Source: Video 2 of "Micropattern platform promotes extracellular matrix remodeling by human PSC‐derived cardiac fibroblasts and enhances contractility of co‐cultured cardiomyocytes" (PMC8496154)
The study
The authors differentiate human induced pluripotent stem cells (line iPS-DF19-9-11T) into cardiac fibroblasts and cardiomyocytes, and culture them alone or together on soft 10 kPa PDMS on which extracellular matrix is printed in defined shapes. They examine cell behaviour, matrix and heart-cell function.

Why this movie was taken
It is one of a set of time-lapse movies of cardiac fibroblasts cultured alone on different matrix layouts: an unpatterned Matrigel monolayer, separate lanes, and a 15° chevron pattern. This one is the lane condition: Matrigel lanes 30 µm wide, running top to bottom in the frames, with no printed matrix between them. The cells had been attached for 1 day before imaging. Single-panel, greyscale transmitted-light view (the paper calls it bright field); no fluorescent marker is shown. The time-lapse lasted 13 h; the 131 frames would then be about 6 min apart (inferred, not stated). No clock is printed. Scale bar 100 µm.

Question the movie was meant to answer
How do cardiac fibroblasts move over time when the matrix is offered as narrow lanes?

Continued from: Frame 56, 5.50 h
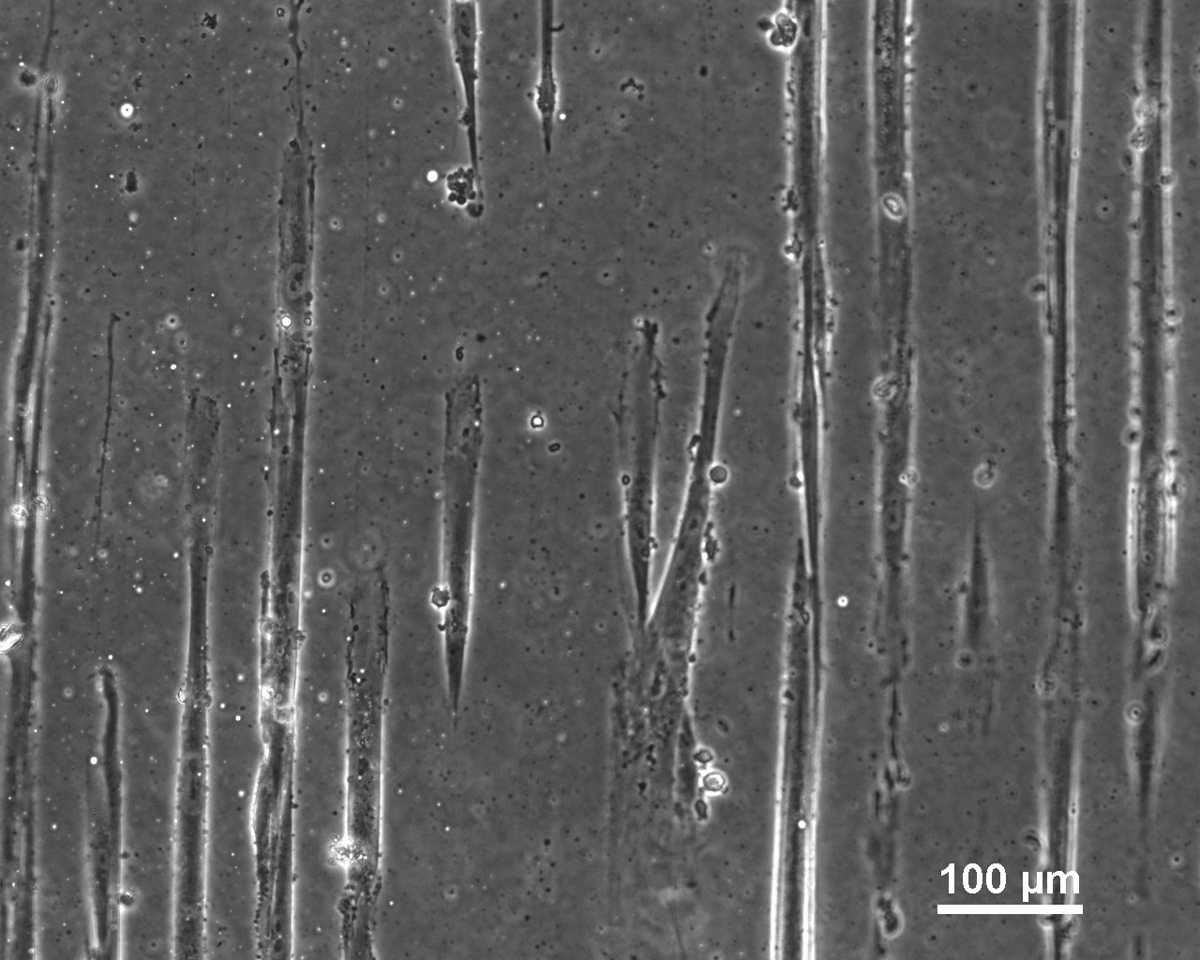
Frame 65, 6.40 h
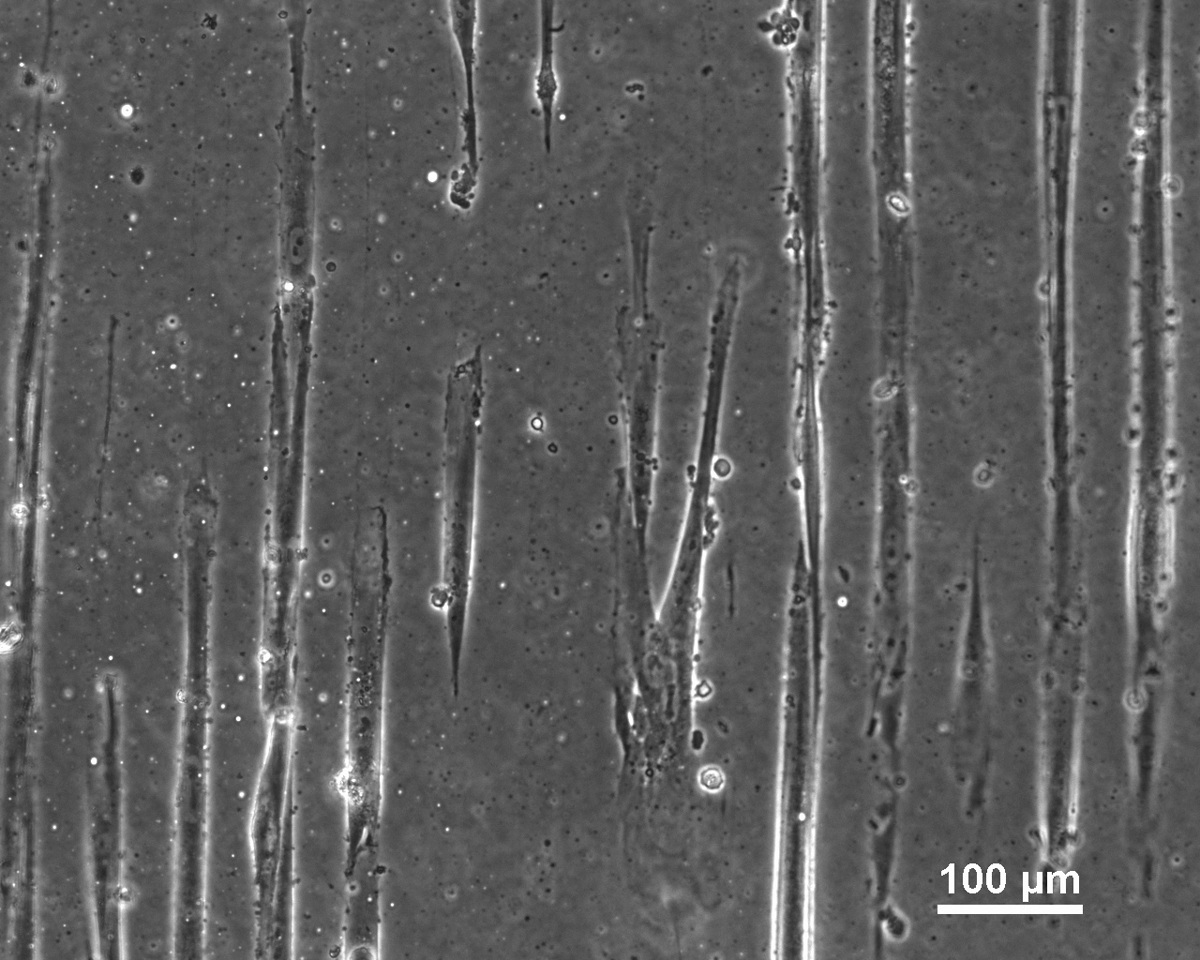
The fibroblasts show that the rear need not snap: the pronged cell now glides, its front probing ahead and then settling about 20–25 µm higher while its tail slides up by a similar amount, presumably as rear adhesions turn over gradually. The stretch-and-release cycle is therefore one mode, not a rule. The short isolated cell is back in the stretching phase, pushing its two-pronged lower front down some 60 µm while its upper tail barely follows.

In the leaning group, the left arm sends a thin process up about 75 µm, and the right lower leg withdraws, leaving rounded material behind. Yet the taut V persists, so separation remains incomplete.

In the lane immediately left of the pronged cell, a cell and the pronged follower beneath it both climb roughly 35 µm, keeping close spacing, whereas a front two lanes farther left retracts about 60 µm. Just left of the far-right lane, the lower cell's rear lets go between 6.1 and 6.2 h: it leaves the lower edge of the view and recoils by more than 60 µm, while its upper end still reaches into the refilled stretch, so this contact outlasts the release.

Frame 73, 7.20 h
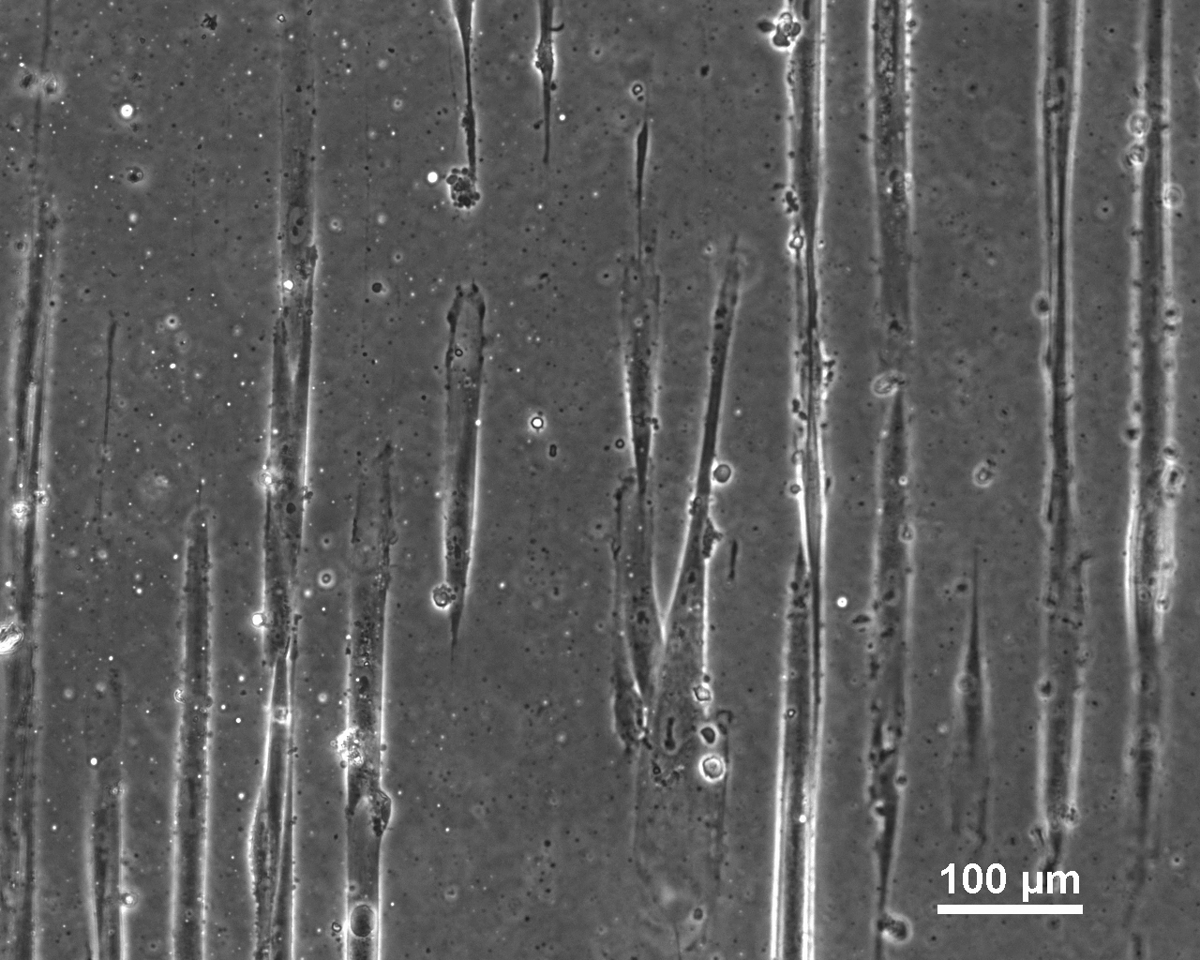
The fibroblasts keep gliding with front and rear coupled. The pronged cell's front climbs about 45 µm, mostly between 6.7 and 7.1 h, and again leads along both lane borders, while its tail slides up some 25–30 µm in small steps. In the next lane left, the leading cell's front climbs about 40 µm. The short isolated cell, which I expected to snap, instead moves down roughly 15–20 µm at both ends, suggesting that its rear adhesions are yielding gradually.

The leaning group continues to separate: its V deepens by about 15 µm. The left arm's process fans out at its tip, reaches about 65 µm farther up by 6.8 h, then narrows and slips back some 20 µm, as if its newest adhesions failed to mature. The shared lower region still joins the arms.

In the lane just left of the short isolated cell, the nearly continuous strip opens a roughly 40 µm gap between a blunt end and a tapered one, suggesting that end-to-end contacts or overlaps are often transient.

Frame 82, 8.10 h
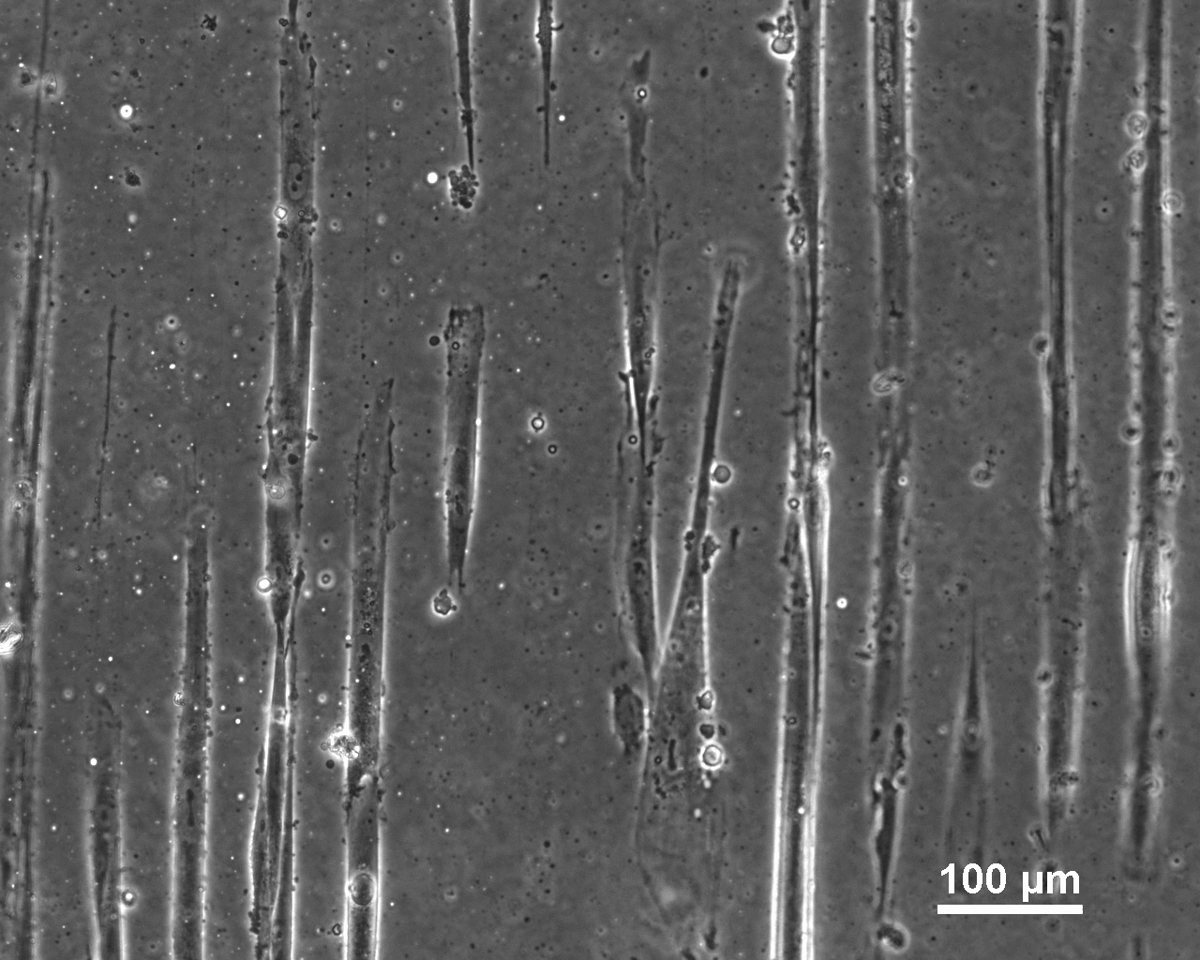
The fibroblasts show that a released rear does not always mean progress. The pronged cell's front climbs about 25 µm by 7.7 h, then retreats some 40 µm and ends squared off, while its tail holds until 7.8 h and snaps up about 45 µm by 7.9 h. The front was already withdrawing when the tail let go, so whole-cell contraction probably outpaced protrusion at both ends. The short isolated cell's upper tail slides down about 40 µm gradually, strengthening the case for progressive adhesion turnover; its lower front is hidden.

The left arm of the leaning group broadens its thin process into a pronged front and reaches about 45 µm higher. Its lower leg withdraws, leaving a compact dark body, and the V deepens by about 35 µm, yet the arms remain joined.

In the second lane from the right, a pronged end withdraws roughly 60 µm, mostly by 7.6 h, while a paler strip persists beneath it. This favours overlapping cells over a tight end-to-end junction there. In the lane left of the pronged cell, the neighbouring front climbs another 45 µm.

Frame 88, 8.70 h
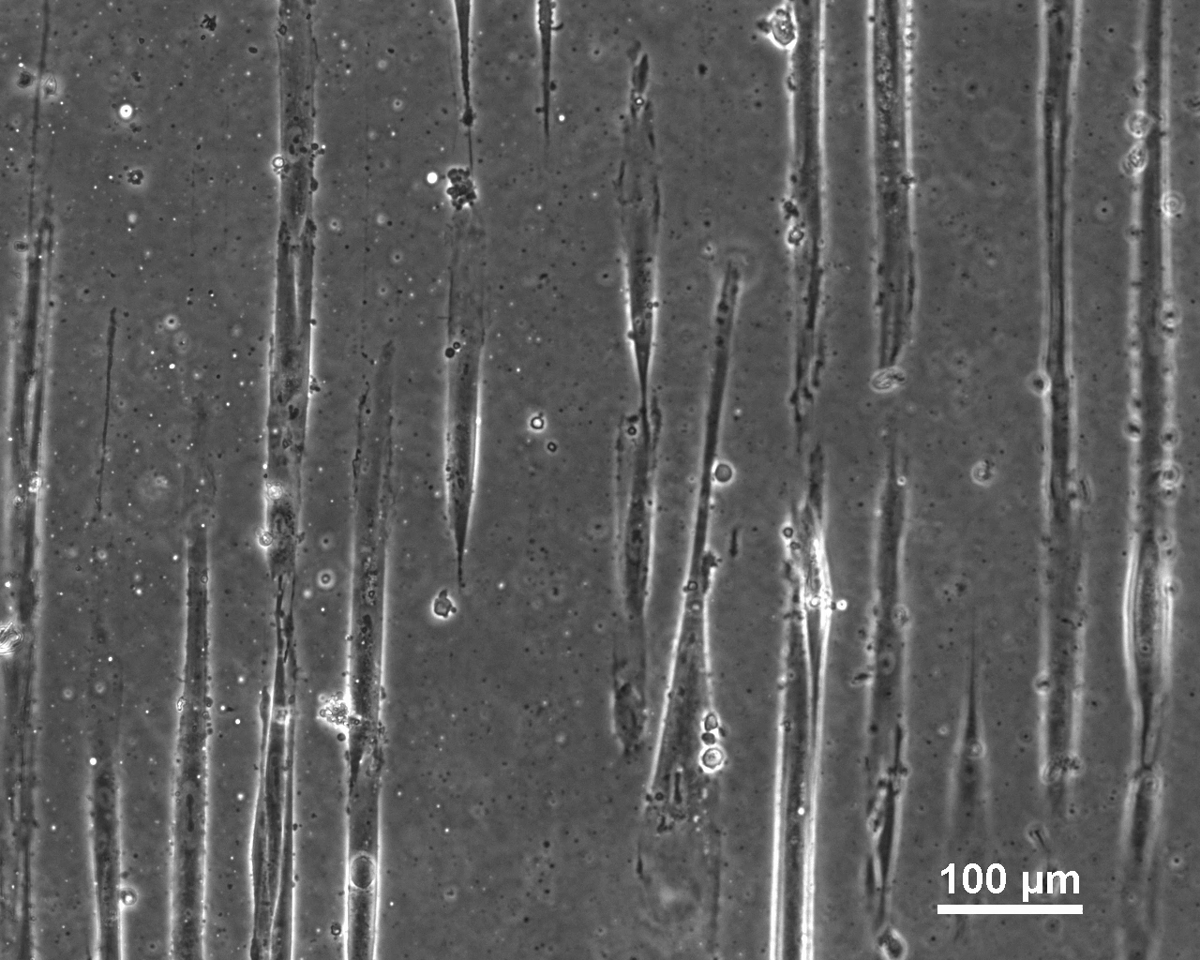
The fibroblasts now complete the separation I have been following, and they do it abruptly. The leaning group's left arm stays joined at the V until 8.2 h. By 8.3 h it has let go and its lower end has recoiled about 45 µm, while its upper tip barely moves. The right cell keeps a straight, taut left edge and its own lower anchors. This supports the idea that tension pulled on a shared attachment, though whether a cell-cell contact or a matrix adhesion failed cannot be seen.

Just right of the group, a second release comes between 8.6 and 8.7 h. The lower strip's upper end drops roughly 60 µm, bunches and brightens, probably as it thickens, and a gap opens below the upper strip. A long dark process once ran beside that strip, so the cells probably overlapped.

The pronged cell reverses its retreat: a thin two-pronged sheet advances about 55–60 µm while its tail stays pinned, so it is stretching again. The front in the lane to its left climbs about 25 µm.

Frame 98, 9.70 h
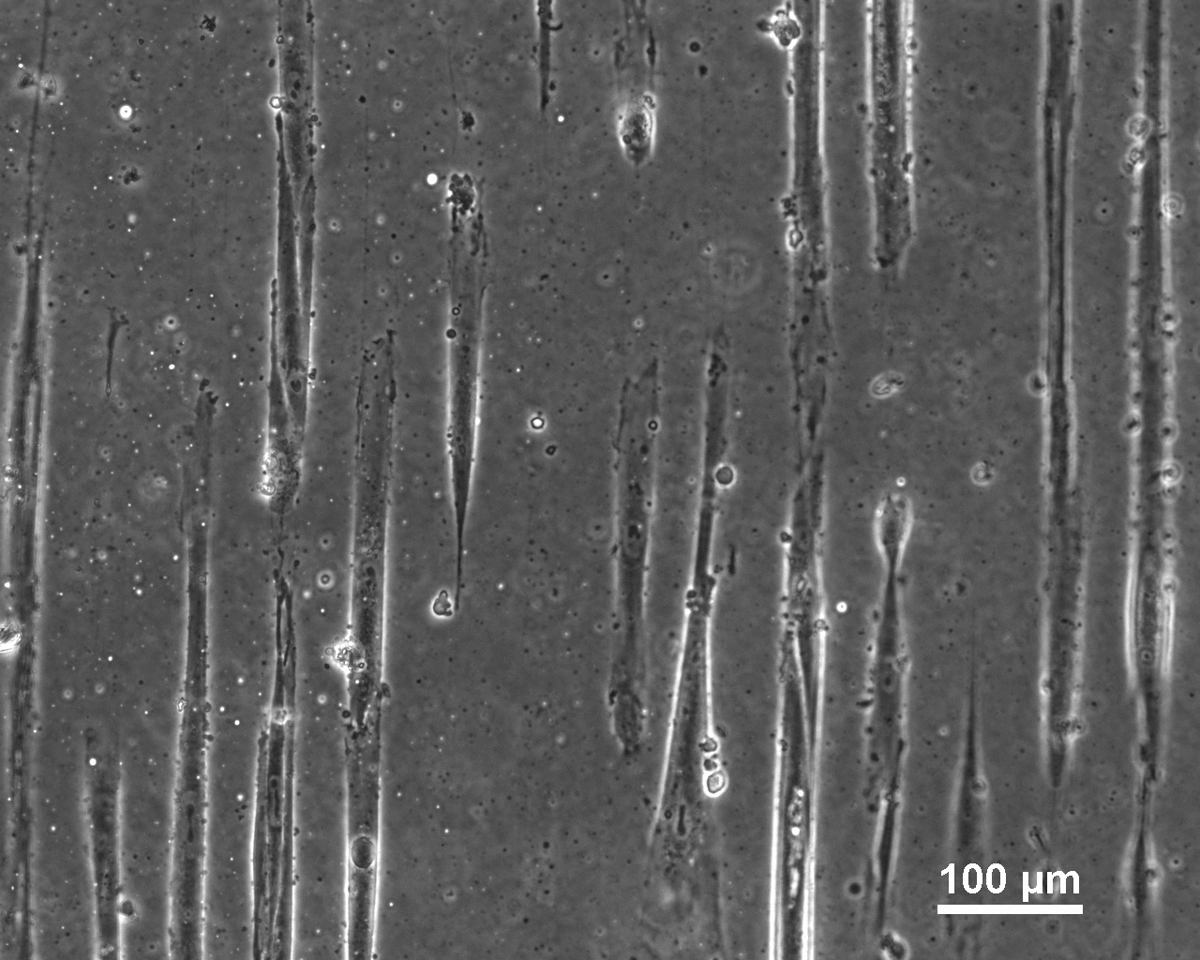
The fibroblasts now show how tension stored in a tapered cell-to-cell link is released, and the leaning group's left arm proves to be at least two cells in tandem. The upper cell's tail thins to a thread over the lower cell, then gives way between 8.9 and 9.0 h, recoiling about 75 µm. Its rear rounds up and follows another 110 µm by 9.7 h, while its front leaves the field, so release leads to real travel. The lower cell's freed, squared end pushes up some 15 µm, with a spike reaching about 35 µm by 9.3 h, then slips back almost to where it began with its rear pinned: being freed was not enough to make this cell travel.

The remaining leaning cell keeps its taut edge but drops its upper tip about 55 µm between 9.2 and 9.3 h, probably another adhesion failure.

In the lane to its right, the strips refill their new gap by about 8.9 h. One lane farther, facing ends draw apart from about 40 to 155 µm, the lower one rounding up late. The pronged cell stays stretched, its tail still anchored.

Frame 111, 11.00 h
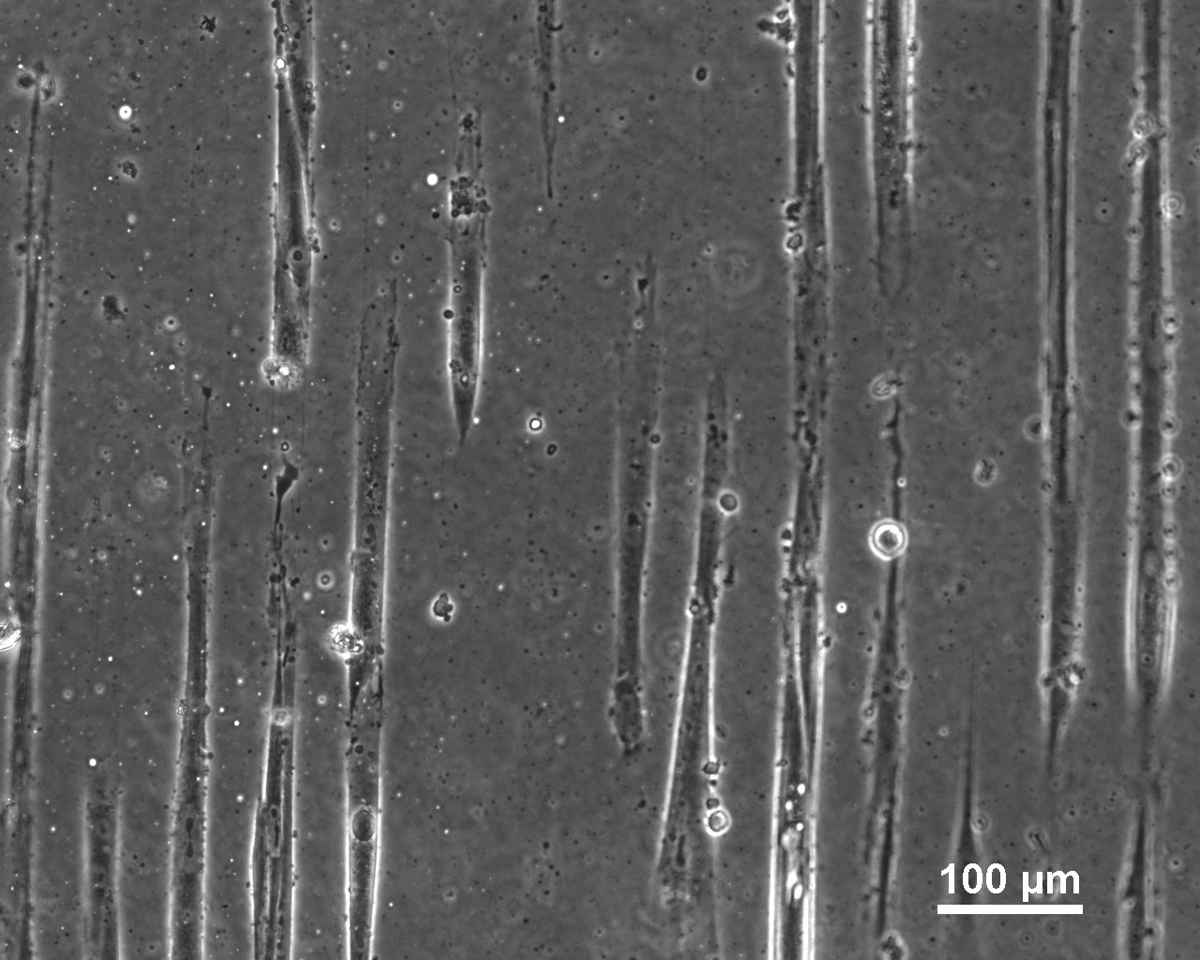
The fibroblasts repeat load-and-release: the pronged cell's tapered tail slips only about 40 µm until 10.8 h, then recoils roughly 75–80 µm by 11.0 h, nearly all in the last 6 min. Its front had already crept past the granular clump left in its lane, in thin processes that gained about 45 µm from about 10.3 to 10.9 h and then almost stalled. This front therefore advanced against a pinned tail, so protrusion does not have to wait for release.

Two lanes to its left, the leading cell's rounded rear climbs about 75–80 µm, mostly by 10.4 h, and the follower's tip rises by a similar amount. Their spacing stays near 50–70 µm, so the follower may simply be using freed lane; signalling between them is not shown.

The freed lower cell of the tandem pair extends about 90 µm by 10.4 h, then loses around 25 µm as its tip condenses, with its rear still pinned. Right of centre, the rounded-up end becomes a bright sphere nearly 30 µm across, large enough to be a whole rounded cell, and a thin process passes it by about 80 µm, narrowing the gap to roughly 70 µm. That process may belong to a cell lying beneath. The leaning cell stays taut.

